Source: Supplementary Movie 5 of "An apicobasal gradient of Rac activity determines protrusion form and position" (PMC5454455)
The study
The authors image the epithelium of the notum (dorsal thorax) in living Drosophila pupae, using transgenes that sense or change the activity of the GTPase Rac, and ask how Rac relates to the actin-based protrusions of epithelial cells.

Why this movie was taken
It is one of the light-activation experiments. The cell expresses mCherry-tagged photoactivatable, constitutively active Rac (PA-RacQ61L) in a MARCM clone; 458 nm laser light exposes the active Rac. This cell has left the epithelial sheet (delaminated). In the first frame, before photoactivation, it has an apparent front-rear polarity and a prominent lamellipodium (a broad, sheet-like protrusion). Photoactivation was then applied repeatedly, at a single z-plane at the level of the lamellipodium. Single greyscale panel, presumably the mCherry signal; each frame is a projection of several z-planes. Stacks 1 min apart, 11 frames; no clock printed. Scale bar 10 µm.

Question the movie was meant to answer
Does raising Rac activity with light change the number, shape or size of the cell's protrusions, and if so how, where and when?

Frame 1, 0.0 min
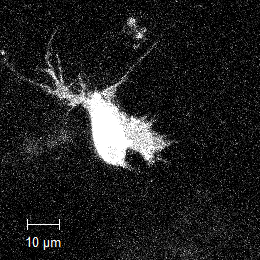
The cell is a notum epithelial cell that has left its sheet, and with it the neighbours and junctions that normally restrict its shape, so its protrusions can spread freely. In other cells, GTP-bound Rac recruits the SCAR/WAVE complex, which activates Arp2/3 to build branched actin that pushes the membrane out as a lamellipodium. Here the Rac carries Q61L, which blocks GTP hydrolysis, and a light-sensitive LOV domain that hides its effector-binding surface until 458 nm light releases it. The mCherry reports where this protein is and outlines the cell, but not whether Rac is active.

Before activation the cell is already polarised. A thin, fan-like lamellipodium extends about 12–15 µm from one side of the thick, saturated cell body, with short spikes along its edge that are probably filopodia. The opposite, tapered end carries long, thin processes, some branched and reaching 20–30 µm; they could be filopodia or retraction fibres left by a trailing rear, and one frame cannot tell. The lamellipodium suggests that endogenous Rac is already working locally. The experiment asks whether added active Rac enlarges this sheet, creates new ones elsewhere, or upsets the polarity.

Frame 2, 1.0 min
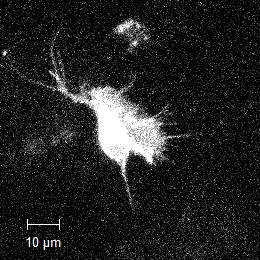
Within a minute of the first light pulses, the cell is protruding from more of its surface, as expected if freed Rac is driving Arp2/3-branched actin beyond the original front. The lamellipodial sheet has widened more than it has advanced: it now runs along the flank to the formerly tapered end, which has become blunt and broad. Its stronger mCherry signal probably means thicker cytoplasm or more protein there, not a readout of Rac activity.

Thin processes are changing too. One about 14 µm long now extends from the body's end beside the front, where there was only a faint stub, and a straight spike of about 8 µm projects from the lamellipodium. Meanwhile, a long process at the tapered end has largely withdrawn, while the others there persist with less membrane between them. The body's back edge has shifted about 2 µm toward the sheet.

With only one pre-light frame, spontaneous protrusion turnover remains possible.

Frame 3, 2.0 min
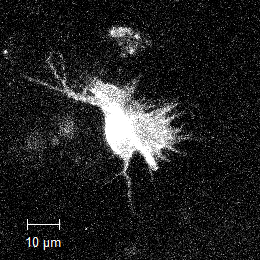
The cell is now pushing its lamellipodium forward as well as widening it, fitting sustained Arp2/3-driven actin assembly downstream of freed Rac. The main sheet has advanced about 4 µm in a minute, and its edge now carries many tapered spikes instead of a few. The straight spike's tip has moved little while the sheet reached further along it, so membrane is probably filling in around an existing actin bundle. The sheet's lower corner has grown into a short, thick arm as bright as the body, so cytoplasm probably fills it, unlike the slender spikes. Beside the main sheet, the newer lobe at the formerly tapered end has also spread 2–3 µm, and its thin process now has a broader base.

The body's back edge has moved another 2 µm or so toward the sheet, and both long processes opposite are several micrometres shorter in view. Together these suggest the cell is shifting forward while its rear withdraws, though processes may also leave the imaged planes. The lower process persists and gains a side branch, so thin protrusions are not simply all being lost. The response remains strongest on the original front side.

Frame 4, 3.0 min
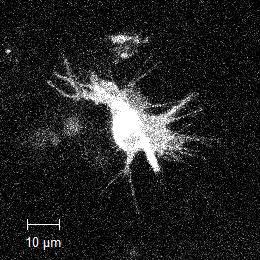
The cell's front is switching from sheet advance to spike growth: bundled protrusions lengthen while the membrane between them stalls or withdraws. Spikes on the main lamellipodium now reach 6-7 µm further, and the thin process between the two lobes has gained about 7 µm, far outpacing the sheet. Deep notches separate the upper spikes where sheet had been, so retreating membrane exposes part of their length, but the advanced tips mean real growth. In other cells, filaments of an Arp2/3 network can be gathered and elongated into filopodia by Ena/VASP or formins; excess active Rac may feed this, though neither actin nor these proteins is visible.

Opposite, the longest process has shortened by about 8 µm while forked branches persist from a broad base, suggesting remodelling rather than simple rear collapse.

The body's back edge has shifted another 2 µm or so, whereas a labelled speck near the old rear moved only about 1 µm. Tissue drift can therefore explain part of the shift I read as forward movement, but not all of it; the rest is cell movement or reshaping of the body.

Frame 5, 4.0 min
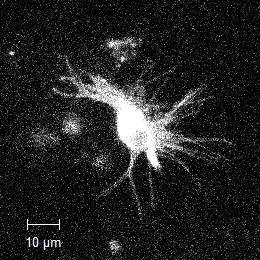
The cell is still converting its front from sheet to spikes, now visibly losing sheet. The continuous lamellipodium withdraws by about 1 µm between its spikes and the sheet-like area of the cell falls by about a tenth, while several tips have moved outward another 3-5 µm. This exceeds the body's shift of about 1.5 µm, so the spikes are growing as well as being exposed. Branched actin between them is probably turning over faster than it is replaced while bundles keep elongating. Why is unclear: the light dose is local, and excess Rac could redirect actin or be countered by feedback.

Spiking has spread around the body. A new process of about 12 µm appears beside the thick arm, curved ones fan out near it, and the left branch of the forked process is longer and thicker. Two faint spikes replace the single one between the lobes, by splitting or fresh growth.

At the old rear, tips have drawn in only 2-3 µm and the arm remains. Nearby structures move inconsistently, so migration remains unproven.

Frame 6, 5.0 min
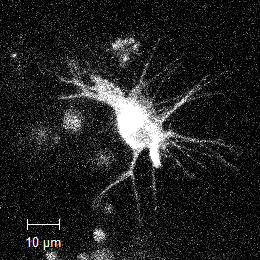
The cell has now lost most of the sheet at its original front, and thin, probably filopodial protrusions dominate there. Between the upper pair of spikes and the fan below them, and between the fan's own spikes, membrane has withdrawn about 2-3 µm, so the cleft nearly reaches the body, whose adjoining margin looks brighter, perhaps as cytoplasm is drawn back and thickens.

The spikes did not retreat with the sheet: several front tips have moved outward another 3-4 µm, and one faint spike between the lobes is now a distinct process that has gained about 7 µm. The body barely moved, so this is extension rather than carriage. Bundled filaments probably keep elongating while branched networks between them disassemble; whether bundling competes for actin or Rac feedback weakens the sheet cannot be told here.

Elsewhere the response is uneven. The fork's left branch lengthens by about 3 µm, the process beside the thick arm holds steady, and the old rear's arm persists with narrower, more separated prongs, some 1-2 µm shorter.

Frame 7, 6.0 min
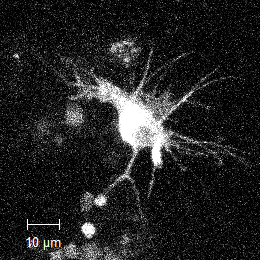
The cell is building sheet again, so the change from lamellipodium to spikes was not one-way. On the front flank, between the slender spikes near the old rear and the upper pair of front spikes, a diffuse veil of membrane has spread about 4-5 µm, fringed with short new spikes. The machinery for branched actin is therefore probably still available, with Rac output shifting from place to place; where active Rac sits cannot be seen.

Elsewhere each spike behaves on its own. The upper front pair and one slender neighbour have gained about 3-5 µm, bending as they lengthen, while the other neighbour has shortened by about 3 µm. The lower fan keeps its long tips but draws closer together, and its shortest member withdraws.

The process beyond the thick arm has lost about 4 µm. The fork's left branch now ends at a bright rounded body, so shortening, overlap and contact cannot be separated. The old rear's prongs have drawn in 3-4 µm, beyond the roughly 1 µm drift of the body, suggesting real retraction.

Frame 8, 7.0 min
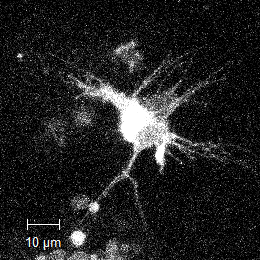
The cell is now remodelling its spikes one by one while its body spreads toward the front. The clearest loss is the process beyond the thick arm, which has withdrawn about 8 µm to a short stub while the arm itself stays, so its core bundle probably disassembled or was pulled back, though it may have left the imaged planes. In contrast, the fork's left branch continues as a faint thread about 6 µm past the rounded body, so that body did not mark its end, as my last note allowed; either it has grown or a dim tip has become visible.

At the front, the veil persists and one of its spikes lengthens about 4 µm, supporting renewed local sheet building. One slender spike has swung toward its neighbour, showing that its shaft pivots. The adjoining body margin advances 1-2 µm and its dimmer, probably thinner region widens, as if cytoplasm is flattening. The old rear's prongs narrow, but their tips draw in little.

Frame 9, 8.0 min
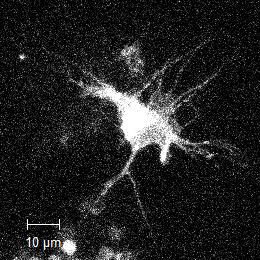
The cell is filling in part of its front again: cytoplasm and sheet push into the cleft between the upper pair of spikes and the lower fan, where membrane had withdrawn by 5 min. The margin there has advanced about 2-3 µm and carries a faint new curved process, while the back edge barely moves, so this is local spreading rather than whole-cell drift. Branched actin is probably being rebuilt there, although pressure-driven cytoplasmic flow could contribute.

Spikes remain independent. The slender one nearest the old rear gains about 6 µm, whereas the upper pair changes little in length. The lower fan bends and loses its shortest member. The thick arm narrows and loses the stub beyond it.

The fork's right branch straightens and reaches about 2 µm further. Its left branch persists, but the rounded body has faded to a diffuse patch and the thread beyond is no longer visible. That body was therefore probably a separate object rather than a swollen tip; the thread may have retracted or left the imaged planes.

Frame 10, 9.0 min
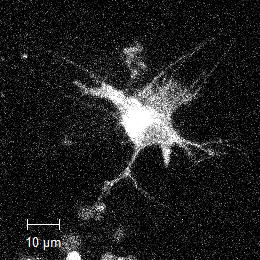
The cell is now concentrating sheet building in one part of its front. Between the slender spike nearest the old rear and the upper pair, the veil has spread about 4-5 µm into a continuous lamellipodium, engulfing the lower shafts of these spikes. Branched actin is probably filling in between existing bundles, as at 2 min. The slender spike's tip advances little, no more than about 2 µm, so here the sheet is catching up with a bundle that is already long.

Beside it, the margin of the cleft above the lower fan slips back only about 1 µm and keeps much of its recent advance, but the curved process disappears. The thin protrusion was therefore brief while most of the cytoplasm stayed. Whether the growing veil draws actin, active Rac or cytoplasm away from this margin cannot be told here.

The fork's right branch has swung toward the front, its visible end moving about 9 µm, so it is probably weakly anchored. The short thick arm dims and tapers, and the lower fan shows a new side branch.

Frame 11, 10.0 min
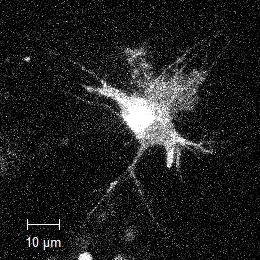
The cell is driving its largest renewed burst of sheet growth on the original front flank, so ten minutes of repeated activation have not exhausted its ability to protrude. The lamellipodium has advanced about 5-6 µm and broadened past the lower member of the upper pair, burying more of the spike shafts. Branched actin is probably filling between bundles faster than they lengthen. The saturated body shrinks slightly, perhaps as cytoplasm enters the sheet, though bleaching could contribute.

The cleft stays open, while the lower fan loses its outer branches, about 3 µm or more, so protrusion remains uneven. A thin process now runs beside the thick arm, either new or the fan's side branch swung across. The fork's left branch straightens and gains about 5 µm; its right branch swings back, supporting weak anchoring. The old rear's main prong draws in 2-3 µm, but the rear is not bare: a thin thread of about 10 µm persists beside the prong, and another, barely visible a minute ago, now stands out along the back flank.

Overall, the protrusions change in number, shape and size, but one pre-light frame cannot prove that Rac caused it.

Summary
Outside its epithelium, this cell is free of the junctions that limit protrusion. From other work, light exposes Rac's effector surface in PA-Rac, and active Rac drives branched actin through SCAR/WAVE and Arp2/3. In the original LOV–Rac tool this reverses with a lifetime of about 43 s (PMC4428443), so stimulation here may be pulsed rather than steady. The mCherry shows the protein and cell shape, not Rac activity or actin.

At 0 min the cell has one lamellipodium, with long, thin processes opposite. By 1–2 min the sheet widens along the flank and advances about 4 µm. At 3–5 min it withdraws between thin spikes, probably filopodia, that grow to about 20–25 µm; new processes also arise around the body. From 6 min the cell rebuilds sheet, mostly on the adjoining flank, while one cleft at the original front fills by 2–3 µm at 8 min and keeps most of that. By 10 min a broad lamellipodium spreads among spikes on the front flank, while the old rear's main arm has narrowed and shortened but still has thin threads. The body's back edge shifts about 10 µm. A nearby labelled speck drifts about 8 µm, but steadily, whereas the body makes most of its move by 4 min. Drift therefore does not explain the early shift; cell movement and change of body shape cannot be separated.

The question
Partly. After activation the cell's protrusions change in number, shape and size. The area of body plus sheet, spikes excluded, rises from about 500 to 570 µm² by 2 min, falls to about 445 µm² at 5 min, stays low to 9 min and returns to about 530 µm² at 10 min. Spikes crossing an arc 21 µm from the body centre on the front side rise from 1–2 at 0–2 min to 6–8 at 3–6 min, then fall to about 5 at 8–10 min. Changes are strongest at the original front and its flank, but new processes also appear around the body at 1 and 4 min while the old rear's main arm shrinks. The response is therefore neither a steady lamellipodial expansion nor uniform around the cell.

Two companion light movies show each half of this response: a delaminated cell with few protrusions grows several lamellipodia, while a lamellipodium of a cell within the sheet shrinks as filopodia extend. The starting state may therefore matter. The timing fits a Rac effect, but with one pre-light frame, one cell, and no unilluminated or light-insensitive control, spontaneous turnover remains possible. In a companion movie of a wild-type cell still in its epithelium, thin protrusions also grow and retract within minutes; it is not a matched control.

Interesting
1. The cell loses sheet at its original front (3–5 min) and rebuilds it mainly on the adjoining flank (6–10 min), so the sheet relocates rather than simply switching off and on. Rac feedback, pulsed Rac activity or competition for actin could cause this. The relocation is clear; the cause is a guess. Image a Rac sensor and F-actin reporter in separable channels, vary the light dose and place, and deplete SCAR or Ena.

2. Spikes outlast the sheet, and membrane later fills in between them (2, 9 and 10 min), so bundles may template lamellipodium regrowth. The sequence is fairly sure; guidance is uncertain. Sever individual spikes by laser, or reduce fascin (Singed), and map where sheet returns.

3. The forked process keeps its branch point within about 1–2 µm from 3 to 10 min, while the body moves several micrometres and the stalk lengthens. The branch point may be attached to matrix or a neighbour, even though the branches swing. Confidence is low to moderate because of drift and projection. Image integrin or talin with matrix and neighbours labelled, then cut the stalk and measure recoil.

